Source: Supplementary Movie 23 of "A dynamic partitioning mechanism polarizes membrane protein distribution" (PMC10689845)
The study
The authors ask how membrane proteins come to be distributed in different regions of the plasma membrane, using Dictyostelium, macrophage-like and neutrophil-like cells, live imaging, optogenetics and simulation.

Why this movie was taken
It belongs to the optogenetic tests in differentiated human HL-60 neutrophil-like cells, stimulated with fMLP before imaging. The cell expresses Lyn11-CIBN-GFP, a lipid-anchored membrane protein, and CRY2PHR-mCherry-R+, a cytosolic protein carrying a short positively charged peptide. Blue light (488 nm) makes CRY2PHR bind CIBN, and is used to bring the peptide to Lyn11. The panels carry no names; from the colours and text, left (green) is probably Lyn11-CIBN-GFP, middle (magenta) CRY2PHR-mCherry-R+, and right (grey) transmitted light. The printed clock runs from 0 to 364, in seconds by the paper's convention, about 7.6 s per frame. In the paper's figure, blue light is switched on at time 0. Scale bar 10 µm.

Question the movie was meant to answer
Where are the peptide and Lyn11 in the cell over time under blue light, and does either distribution change as the cell moves?

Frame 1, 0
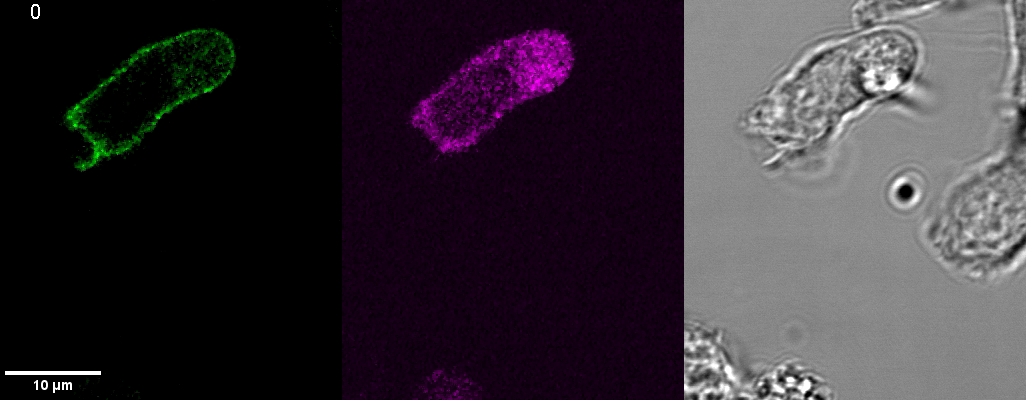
This is a neutrophil-like HL-60 cell primed with fMLP, a bacterial-type peptide. Its receptor signalling normally drives Rac and actin to push out a front, while RhoA and myosin contract the rear. The inner leaflet is polarized too: in migrating cells, anionic lipids tend to be depleted at protrusions and retained along the back and sides. Lyn11-CIBN is held in that leaflet by lipid anchors. Bound to CIBN by light-activated CRY2PHR, the positively charged R+ peptide would give the complex an extra electrostatic grip on it. The experiment asks whether that grip is enough to redistribute the peptide, and Lyn11 with it, as fronts and backs form.

The cell is already elongated, with one rounded end and one ragged end carrying thin projections. A faint arc beside the ragged end in transmitted light is probably the edge of a thin sheet, so that end is the likelier front. Lyn11 lines essentially the whole perimeter, including the projections, with no broad region cleared; a weaker haze inside the rounded end may be internal membrane or membrane grazed by the focal plane. The peptide is still largely cytosolic, filling the rounded end and dim across a large central area, probably the nucleus excluding it. Somewhat stronger peptide near the ragged end could be thin cytoplasm around that area or the very start of recruitment.

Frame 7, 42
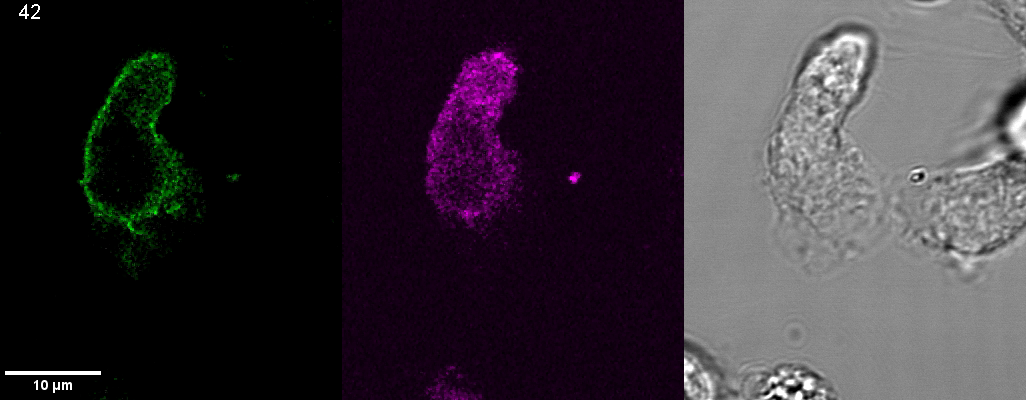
The ragged end turns out to be the front. The faint arc beside it at clock 0 grows into a thin, veil-like lamellipod, plain by about clock 14, probably through Rac-driven branched actin, and the sheet then broadens around one flank. The cell body swings to follow the new front, while the rounded end narrows and is drawn in as the rear, leaving fine threads behind it that are probably retraction fibres. That fits actomyosin contraction, though myosin is not labelled.

Lyn11 remains a continuous line along the outer side of the bend, but is faint and patchy in the new sheet. This could be early exclusion from the protrusion, but so thin a sheet, partly out of the focal plane, would also look dim. Recruitment appears to begin at once: along the smooth outer side, peptide on or just inside the Lyn11 line rises by about a third by clock 14–21, while the rear cytoplasm dims by about a tenth. The gain then stalls as the cell bends. In other cells CRY2 reaches CIB1-bearing membrane within seconds of blue light [PMC5601944], so the peptide still filling the rear cytoplasm at 42 s may simply outnumber available CIBN. It barely registers in the sheet.

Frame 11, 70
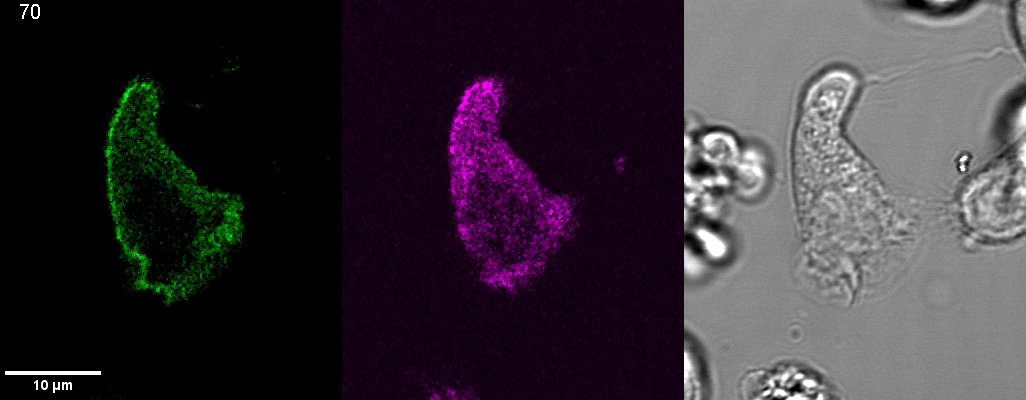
The cell is moving its body into the lamellipod it made earlier: the front widens into a fan with two leading corners, while the rear narrows and advances about 2–3 µm, still trailing threads. Protrusion ahead and probably myosin-driven squeezing behind would together push cytoplasm forward. By clock 63–70 the front has folds that look like ruffles, where the sheet lifts and doubles back.

Lyn11 now weakens the idea of early exclusion: it fills the advancing sheet strongly at clock 49, then lines the fan's irregular margin, so its faintness at 42 was probably thinness or focus. The peptide enters the front too, gathering at both corners, where folded membrane and thicker cytoplasm could add signal. More telling is a clearer peptide rim along the smooth outer side and rear by 63–70, consistent with increasing recruitment to Lyn11. Considerable peptide remains inside, and neither protein is yet clearly confined to the back.

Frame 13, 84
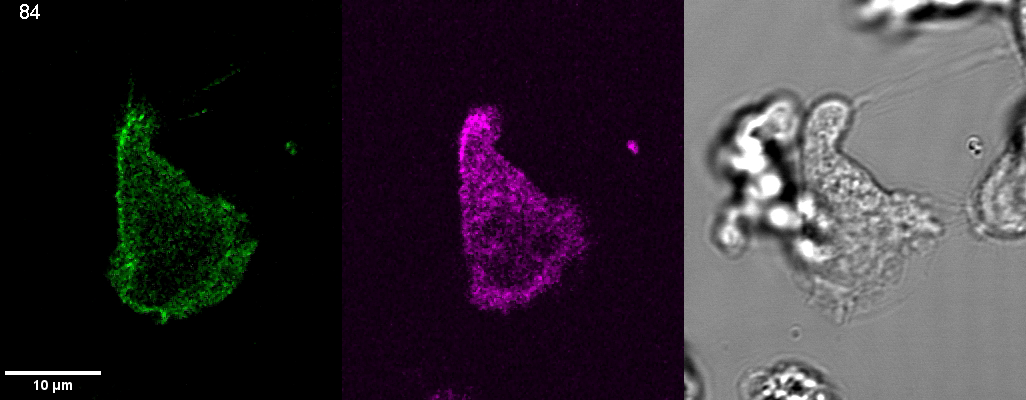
The cell keeps crawling into its broad fan. The rear draws in by about 3 µm in 14 s while the front gains roughly 1–2 µm, so the tail shortens and narrows, probably through myosin contraction and release of rear adhesions. The retreating rear leaves threads that carry Lyn11, so these are membrane tethers or retraction fibres, with no clear peptide in them.

The front also fills its former notch and spreads sideways on the outer flank. Here the two proteins begin to differ: Lyn11 reaches the edge of this new lobe, whereas peptide stops 1–2 µm short of it. The peptide is now strongest along the narrow tail and adjoining outer edge. This could be early electrostatic retention at the back, but thick tail cytoplasm and a thin lobe would give a similar pattern, and peptide still lines the leading rim.

An unlabelled clump drifts against the flank, but the lobe had begun before it overlapped that site.

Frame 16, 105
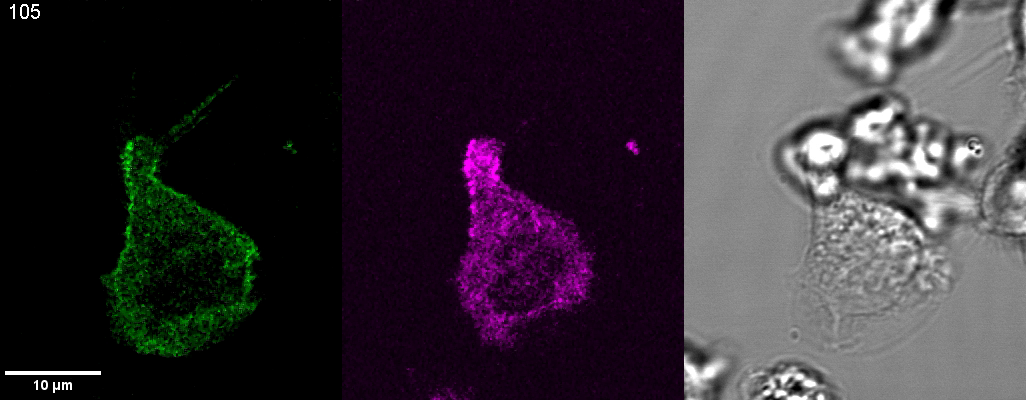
The cell has smoothed its ragged front into a broad lamellipod that advances about 3–4 µm. The tail draws in by a similar distance but slows from roughly 1.7 to 0.6 µm per frame, so protrusion now outpaces rear retraction. One Lyn11-bearing thread stays anchored far behind the retreating tail and becomes more continuous, as expected of a retraction fibre.

The two proteins separate further. Lyn11 fills the new sheet, whereas peptide enters it mainly as a short tongue and is weak across the outer part. The peptide "leading rim" at 84 now looks more like the boundary of thicker cytoplasm, since a similar arc persists while the sheet extends beyond it.

Peptide remains concentrated in the knobbed tail and along the adjoining flank. On the knob's outer side it peaks on the Lyn11 line, about a fifth above the knob's interior, which favours recruited peptide held at rear membrane; unbound peptide filling the thick tail and missing from a thin sheet could explain much of the rest. Lyn11 on that line is about 1.75 times its typical level around the body, a smaller rise than the peptide's and little more than it already showed along the rear at 63–84, so Lyn11 itself has not clearly moved rearward.

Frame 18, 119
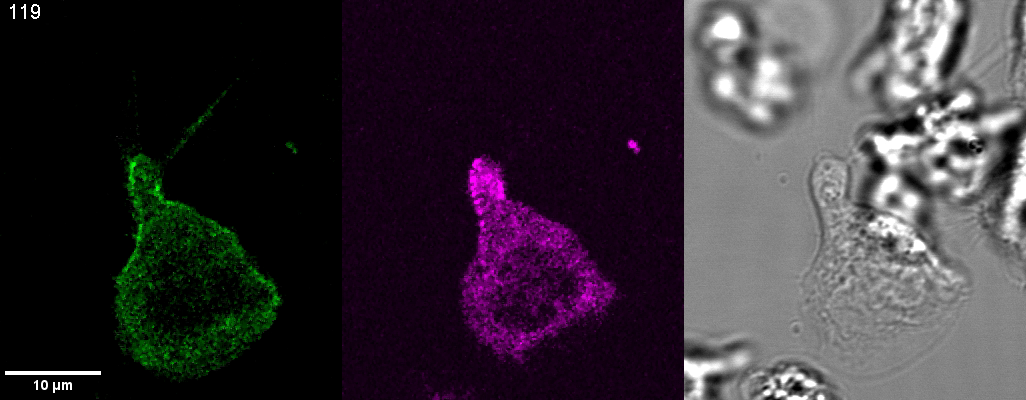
The cell has settled into steady crawling: the front and tail each advance about 2 µm in 14 s, so protrusion and rear retraction are now balanced, unlike at 105. One flank also pushes out, replacing the notch beside it with a pointed corner as the front becomes a smoother fan. Drifting cells or debris clear the tail, revealing a blunt knob with internal granules, joined to the body by a neck. This is probably a uropod, shaped by myosin contraction; the Lyn11-bearing retraction fibre behind it persists, with only a trace of peptide.

Peptide stays most concentrated in this knob, at about twice its body level. It fills the interior but also forms a rim on the knob's outer side, about a quarter brighter than the filling and lying on the Lyn11 line. The bright flank line has shortened toward the neck. Thick cytoplasm holding unbound peptide therefore explains much of the signal, while the one-sided rim is better explained by recruited peptide. Lyn11 is also brighter along that rim, about 1.7 times its level elsewhere. Peptide extends into the flank corner, but is sparse in the outermost 1–2 µm of the leading sheet, where Lyn11 remains, so the proteins still differ most at the thin front, and Lyn11 shows no broad rearward shift.

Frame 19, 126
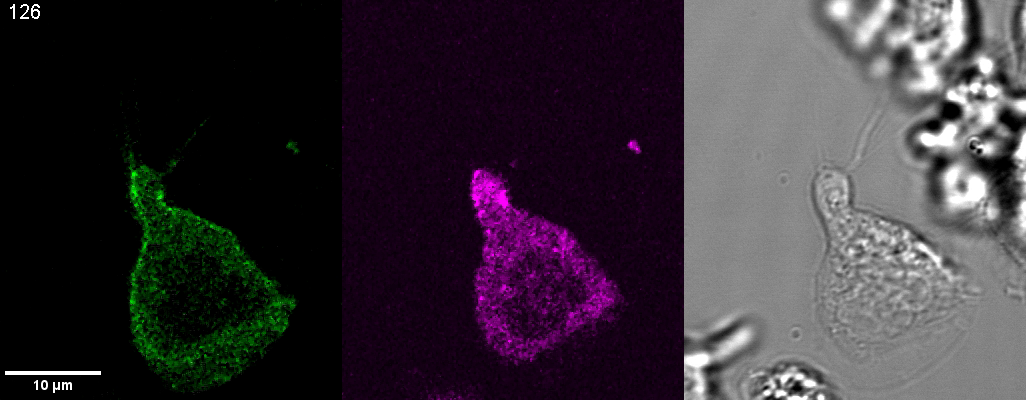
The cell is now veering toward its pointed flank corner. That corner and the opposite flank each move about 1.5 µm in the same direction, one extending and the other drawing in, while front and tail advance about 1 µm each. This would fit a sideways bias in Rac-driven protrusion with contraction opposite, neither of which is labelled. The tail keeps its knob and neck. The drifting clump clears one side, exposing a straight strand from the knob that matches a Lyn11-bearing retraction fibre; Lyn11 is now dimmer along its far part, perhaps from detachment or loss of focus.

Lyn11 follows the corner's new edge, but the peptide there barely advances, so the peptide-poor margin widens to about 1.5 µm, and to nearly 3 µm at the front. Peptide still fills the knob. This fits either exclusion from fresh protrusion or cytoplasm lagging behind a thin sheet; Lyn11 still shows no clear rearward shift.

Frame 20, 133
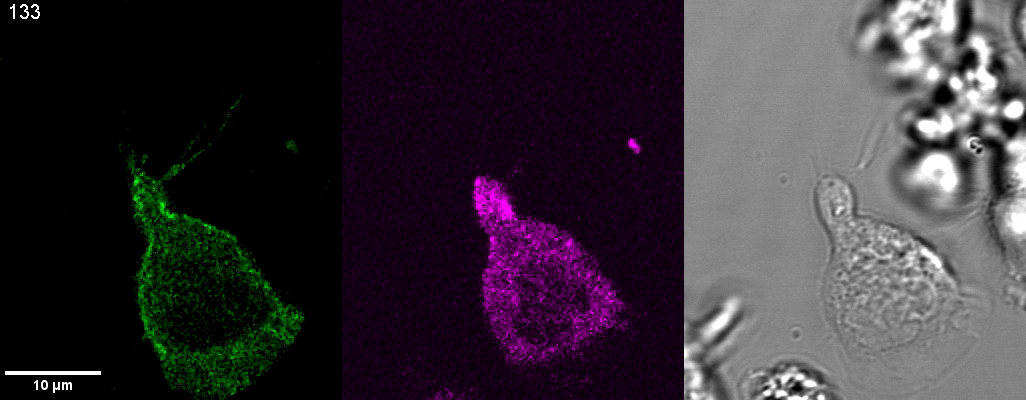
The cell keeps veering toward its flank corner: the corner extends by roughly 1.3–1.5 µm and the front by at least 0.8 µm before its tip reaches the edge of view, the opposite flank draws in, and the knobbed tail follows by about 0.8 µm. The side strand shows a gap beside the knob in transmitted light, but Lyn11 runs across that gap to the knob, so the fibre is still attached there. Lyn11 is clear again along its far part, so its dimming at 126 was probably lost focus rather than detachment.

Lyn11 fills the enlarged corner and leading sheet, but the peptide's forward limit hardly moves, leaving a peptide-poor zone of at least 3.5 µm at the front. Peptide in the knob stands out sharply from the body and is about a quarter brighter along the outer Lyn11 line than inside. Lyn11 there is about 1.6 times its level elsewhere, far less than the peptide's contrast. This strengthens the rearward bias of the peptide and points to some recruited peptide at the rear membrane, although the filling could still be unbound peptide in thick cytoplasm; Lyn11 itself is not visibly shifting back.

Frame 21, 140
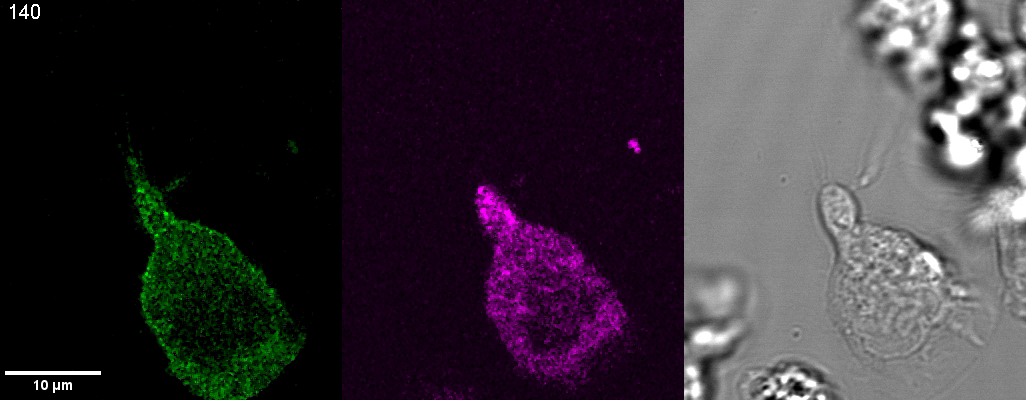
The cell keeps crawling, with the knobbed tail advancing about 1 µm, while its leading sheet now extends beyond the field, so its full advance cannot be followed. The peptide's forward limit moves about 2.3 µm straight ahead but hardly at all toward the flank corner, where the Lyn11-filled, peptide-poor margin widens to about 2.5 µm. Cytoplasm flowing into the sheet could do this. The focal plane has also moved: Lyn11 becomes hazier across the whole body and its rim less crisp, as when the plane nears the lower membrane, and more of the thin sheet would then be in focus. The change therefore does not show that the margin is refilling. The flank corner turns forward and becomes blunter.

The knob becomes a cleaner oval with a tighter neck, probably through local myosin contraction. Peptide remains highest there, as a filling whose outer rim is no longer distinct in this softer frame.

The near end of the side strand has followed the knob by about 1.6 µm. Lyn11 fades along the far strand, which transmitted light still shows.

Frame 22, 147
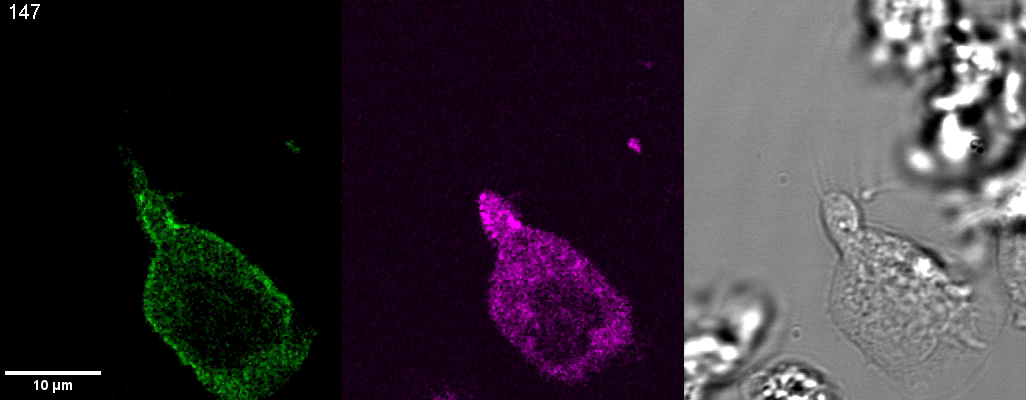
The cell keeps crawling, its knobbed tail following by roughly 0.8 µm, while the flank corner extends about 1 µm as a lobe set off from the body by a small notch. Lyn11 fills this lobe and the leading sheet, whose tip is still beyond the field. The peptide's forward limit slips back by only about 0.4 µm. Lyn11's body rim and the dim central area, probably the nucleus, are crisp again, as expected if the focal plane has returned.

Peptide still fills the knob, and its rim along the knob's outer Lyn11 line is distinct again, about a quarter brighter than the interior. Both proteins are also bright at one side of the neck, as folded membrane there would produce, so that spot does not show selective retention. Lyn11 shows no broad rearward shift.

The side strand swings sharply sideways and curves, while the threads behind the knob stay straight. Its far part has therefore probably come free or been dragged by the drifting clump, rather than staying fixed to the substrate.

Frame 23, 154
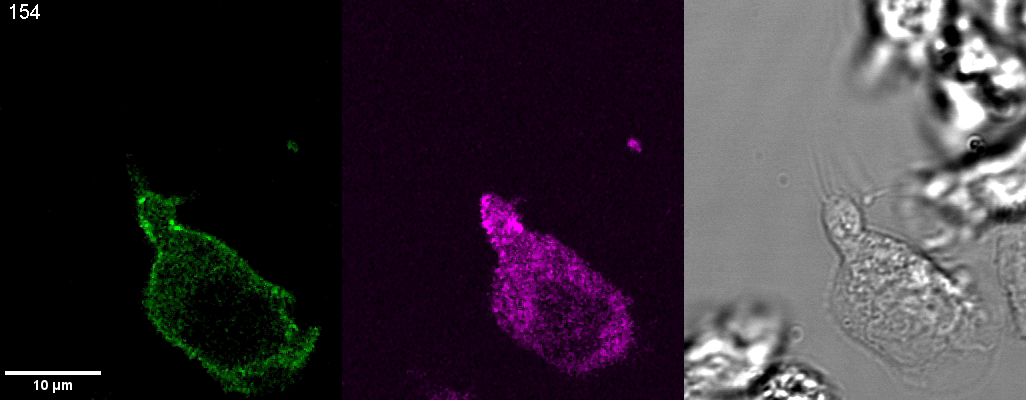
The cell nearly pauses: the knobbed tail follows by only about 0.3 µm, while the leading sheet stalls or slips back slightly. Its flank lobe remains extended and becomes narrower as the notch beside the body deepens, so protrusion there is probably persisting or adhering while the neighbouring margin draws in. Lyn11 now marks two contours, the outer edge of the sheet and lobe and an inner arc along the front of the body. The arc probably reflects folded membrane or the step from thick body to thin sheet.

Peptide stops near that inner arc, its forward limit about 0.8 µm further back, and is almost absent from the outer lobe that Lyn11 still fills. Because the front did not advance, cytoplasm lagging behind fresh protrusion explains this less well, but a thin sheet holding little cytoplasm still could. Peptide remains highest in the knob and neck; Lyn11 also has bright spots there but no broad rearward shift.

The side strand swings no further, and its base stays beside the knob.

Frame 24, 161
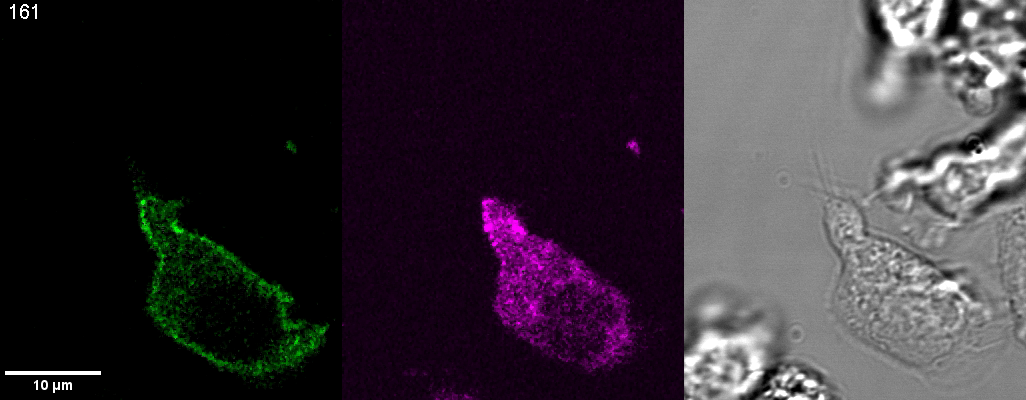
The cell is redirecting its protrusion instead of simply pausing: the flank lobe extends about 1 µm while the former leading margin draws in by 1–2 µm. The knobbed tail advances less than 0.5 µm, so this is mostly front remodelling. Fine ribs fan out across the lobe in transmitted light, probably folds or actin bundles, and the lobe's tip now abuts the margin of a neighbouring cell. Rac-driven protrusion may be focusing at this corner as the older margin loses support, though neither actin nor Rac is labelled.

Lyn11 follows both changes, filling the lobe and retreating with the old margin. The peptide's forward limit stays nearly still, so its poor margin narrows at the old front yet persists in the lobe, where only a faint haze enters. That margin thus depends largely on where the thin sheet moves, again leaving cytoplasmic volume as an explanation beside exclusion. Peptide remains highest in knob and neck, with a rim along the knob's outer side; Lyn11 is brighter on that line than elsewhere but shows no broad rearward shift.

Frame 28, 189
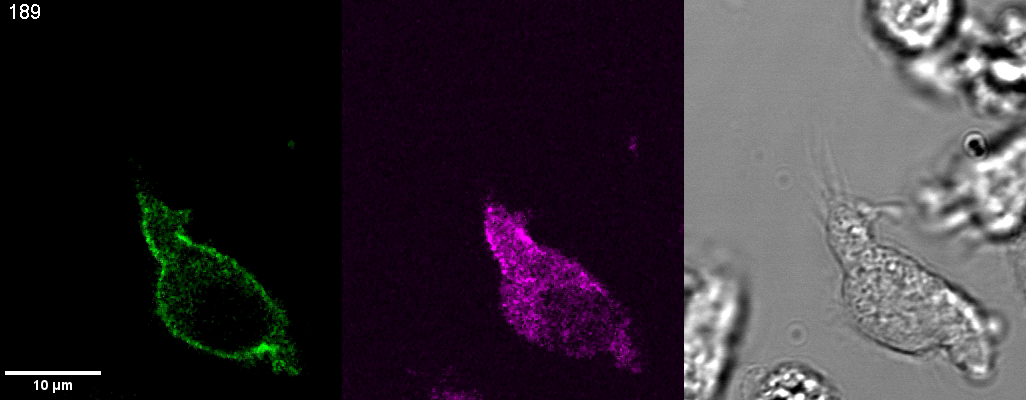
The cell has collapsed its leading sheet and lost most of its forward drive. By about clock 168–175 the ribbed lobe narrows to a spike that still reaches the edge of the neighbouring cell it had met, then pulls back roughly 3 µm; by 189 a blunt, folded lobe has taken its place, turned toward the old front. The body slims while the knobbed tail hardly moves, so this is front retraction, not crawling. Loss of branched-actin support, with cortical contraction, would probably do this, though neither is labelled. Because the collapse follows the contact, contact with the neighbour may have triggered it, but one sequence cannot show that.

Lyn11 follows the shrinking membrane and is brightest where it folds at the base of the new lobe. The peptide barely enters the spike, yet clearly enters the blunt lobe. Its poor margin therefore tracks thin protrusions more than the front itself, favouring cytoplasmic volume over stable exclusion. Peptide stays highest in the knob and neck; Lyn11 still lines the whole body without clear rearward enrichment.

The side strand stays on the knob as the clump withdraws, so it is not simply part of that clump.

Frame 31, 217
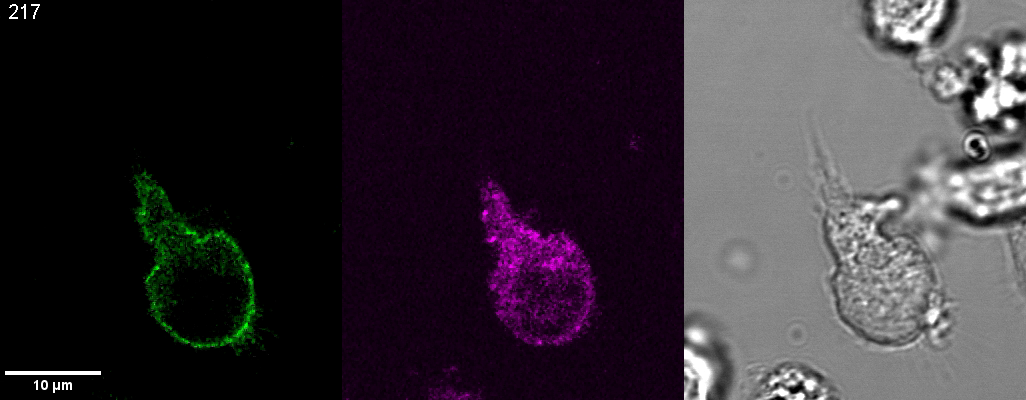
The cell has finished collapsing its front and rounded up. The blunt lobe is drawn back about 4 µm by clock 203, leaving a small folded remnant and fine Lyn11-bearing threads at the old front. Forward drive is lost: the tail end slips about 1.5 µm backward, while the neck widens and the flank beside it bulges. Weak front actin assembly with cortical contraction would fit, though neither is labelled.

From 203, the peptide traces a thin shell along the rounded body, including the former front. Along the old front it peaks about 0.3–0.8 µm inside the Lyn11 line rather than on it, so it is best read as thin cytoplasm squeezed between nucleus and membrane; some recruited peptide may contribute. It does show that the old front no longer lacks peptide once the thin sheet is gone. Peptide highest in the knob now spreads through the widened neck and upper body, so its rear bias weakens, and its outer-side rim on the knob is lost. Lyn11 also loses its brighter line there and is, if anything, stronger along the old-front side.

The side strand shortens and swells into a bead, as a freed membrane tether would.

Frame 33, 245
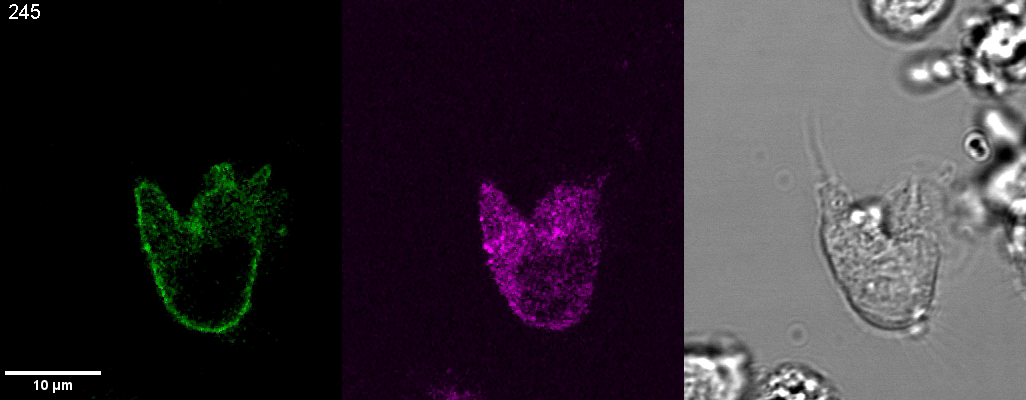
The cell has repolarized, sending a new protrusion from the shoulder beside its old tail, nearly opposite the collapsed front. This lobe rises about 5 µm by clock 231, then slows to roughly 2 µm more by 245 while broadening into a thin, ribbed fan with pointed tips. The old-front end draws in by about 1.5 µm and becomes smooth, like a new rear, while the neck fills out and the old tail merges into the flank. Rac-driven actin at the shoulder, with contraction at the old front, would probably do this; neither is labelled.

Lyn11 fills the new lobe to its tips and still lines the old front crisply. Peptide also enters the lobe strongly, fading only in the outer 1–2 µm and tips, and it is not enriched at the new rear. The protrusion therefore does not broadly exclude peptide, again pointing to a large cytoplasmic contribution, though slow redistribution could also delay any rearward bias.

Two refractile bodies now sit in the cleft beside a Lyn11-bright spot, probably the side strand's bead or folded membrane.

